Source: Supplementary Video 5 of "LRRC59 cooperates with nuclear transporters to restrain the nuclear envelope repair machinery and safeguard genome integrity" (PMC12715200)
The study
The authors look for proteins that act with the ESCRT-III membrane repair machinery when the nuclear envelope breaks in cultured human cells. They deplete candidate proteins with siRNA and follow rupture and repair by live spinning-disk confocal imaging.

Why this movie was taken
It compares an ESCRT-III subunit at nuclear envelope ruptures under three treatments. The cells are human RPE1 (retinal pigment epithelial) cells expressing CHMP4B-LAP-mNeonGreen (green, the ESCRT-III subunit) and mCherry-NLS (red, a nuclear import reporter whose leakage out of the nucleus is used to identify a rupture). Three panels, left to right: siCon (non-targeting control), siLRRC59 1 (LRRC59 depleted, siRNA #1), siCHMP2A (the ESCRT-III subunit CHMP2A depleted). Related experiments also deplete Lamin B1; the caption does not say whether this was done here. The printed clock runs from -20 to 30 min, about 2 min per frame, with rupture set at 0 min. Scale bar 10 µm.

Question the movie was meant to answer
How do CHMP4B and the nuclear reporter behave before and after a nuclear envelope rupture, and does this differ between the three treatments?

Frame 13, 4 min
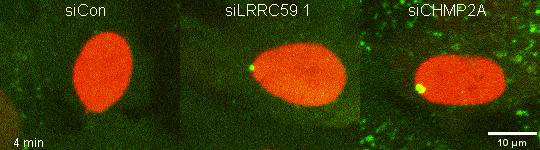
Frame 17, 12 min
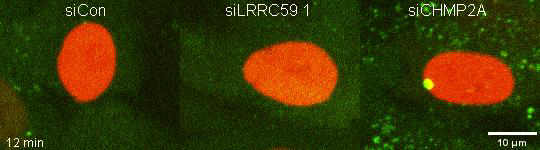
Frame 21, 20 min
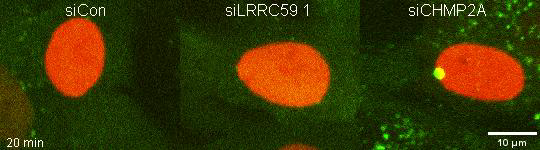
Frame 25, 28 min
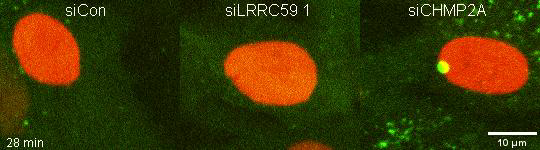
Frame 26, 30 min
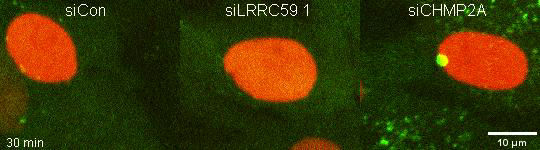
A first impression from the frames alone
The persistent CHMP4B focus overlaps nuclear reporter, then appears to grow toward the cytoplasmic side. Seen: the focus forms at the nuclear end by 0 min, enlarges through about 28 min and moves with the nucleus. Early on it overlaps mCherry-NLS; from about 20 min more of it projects beyond the nuclear outline and its outer side looks dominated by CHMP4B. The nucleus stays largely compartmentalised. Inference: unremodelled ESCRT-III could coat or fill a small nuclear herniation, or keep growing onto adjoining ER and outer nuclear membrane after the hole closes, so the scar becomes a growth site separate from the repair. Axial overlap, saturation and blooming could imitate both the reporter content and some of the growth.

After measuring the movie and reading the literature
Stuck repair protein clump keeps growing after rupture
In the one cell shown without CHMP2A, the repair protein CHMP4B stays at the torn end of the nucleus and builds a clump that widens for about half an hour on both the inner and outer side of the nuclear edge, without moving out of the nucleus.

The tests that would settle this, unsaturated z-stacks, a membrane marker and FRAP, cannot be run on this movie, and repetition is untestable: none of five other movies has a CHMP2A-depleted cell. Everything below is 1 of 1 cell.

After rupture, CHMP4B normally leaves within minutes: the siCon focus is seen in one frame and the siLRRC59 focus is gone by 6 min. In the CHMP2A-depleted cell it stays for all 16 frames and widens from 1.5 um at 0 min to about 2.5 um at 28 min, with small dips. The core is saturated. I simulated a fixed spot that only brightens: to reach the final radius its edge skirt should narrow to about 1.3 px, whereas the late values are 1.57-1.80. Clipping may add to the growth but probably does not explain all of it. Cytoplasmic puncta shrink meanwhile, so a gain change is not the cause.

The reader was right that more of the focus lies beyond the nuclear outline later: the pixels outside roughly double in two outline models and rise by half in the third. But the pixels inside rise by more in number, and the centroid does not move out. Two of three models do give a small rise in the fraction outside. "Two-sided widening" fits better than "growth toward the cytoplasm", though outline error is similar in size to some of these changes.

The reporter overlap is mostly display. Green blobs without reporter read about 55 in red, and the yellow interior is clipped in both colours. The source's red-only stills show no bulge, against a reporter-filled herniation, but they are saturated and show no dent either. The red edge at the focus recedes by roughly 0.15-0.17 um whichever correction is used, while its absolute position depends on the correction. A dent is possible, not shown.

The ordinary explanation is stalled ESCRT-III turnover. The source states that CHMP4B is trapped, plots the rise in 29 cells with retention mostly above 12 min, and shows the larger focus at 30 min in Supplementary Fig. 4i. Its mean mostly levels off after 10 min, unlike the area here. It used fixed-diameter regions, so size and side are not measured. Independently, VPS4 depletion gives large envelope accumulations of CHMP7 and CHMP4B at membrane-enriched lamin gaps. What remains new is a size and placement measurement in one cell; its mechanism and any membrane content are untested.

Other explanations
1) Reporter-filled herniation coated with CHMP4B. Test: red-only channel. Against: source stills at 10 and 30 min show no red bump, and the corrected edge does not protrude. For: Lamin B1 is also depleted, a condition with herniations; the uncorrected edge protrudes early by 0.18 um. The red stills are saturated, so a small one could be hidden. 7%. 
2) Growth mainly onto outer membrane/ER. For: outside pixels double; fraction outside rises in two of three outline models. Against: more pixels are added inside than outside; centroid does not move out. No membrane marker, so the membrane part is untested. 12%. 
3) All growth from clipping/blooming. Simulated: predicts skirt about 1.3 px, seen 1.57-1.80 from 22 min. The model is a Gaussian, so partial contribution remains. 10% as sole cause. 
4) Clump displaces nucleoplasm and dents the nucleus. For: red edge recedes late under every correction tried. Against: absolute dent depends on correction; no dent is visible in the source's red-only still; nuclear turning could do it; one cell. 20%. 
5) Capture of a cytoplasmic CHMP4B body. For: many exist in this cell. Against: the focus appears at the nuclear end in the same 2-min frame as the leak. 3%. 
Rivals 2-4 can coexist with the main explanation.

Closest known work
Nearest: PMC12715200 (source, opened): same cells and treatment; trapping stated and rise plotted. Left as new: only the in-plane size and its two-sided placement, in 1 cell. 
Nearest independent: PMC6465242 (opened, keyword passages): VPS4-depleted HeLa cells have large nuclear-envelope CHMP7 accumulations (>80% of cells) also containing CHMP4B, at lamin B gaps enriched in LAP2 and lamin A/C, 'indicating enrichment in membrane'. Same: ESCRT-III piles up at the envelope when turnover is blocked. Differs: VPS4 not CHMP2A; the passages read show fixed-state counts, not growth after a timed rupture. 
PMC6461442 (opened, keyword passages): yeast chm7-OPEN foci mark fenestrated inner-membrane sheets in the nucleus, often below herniations, by CLEM. Differs in organism, trigger and protein. 
PMC8324300, PMC7606583, PMC11445188 (opened, keyword passages): nothing relevant on CHMP2A in what was returned. PMC4833568: tried, not in the open collection. Other search hits were not opened.

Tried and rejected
Outward shift: three outline models, centroid drift not outward in any, although the fraction outside rises slightly in two. Clipping as sole cause: simulated, predicts a narrower skirt than seen, partial role kept. Global gain drift: cytoplasmic puncta and background fall while the focus grows. Reporter-filled herniation: reporter-free blobs, edge position with three corrections, source red-only stills. Dent: not rejected, not established. Repeats: five other movies, none with siCHMP2A; the envelope-wide spread in Videos 6 and 7 is a different treatment and pattern.

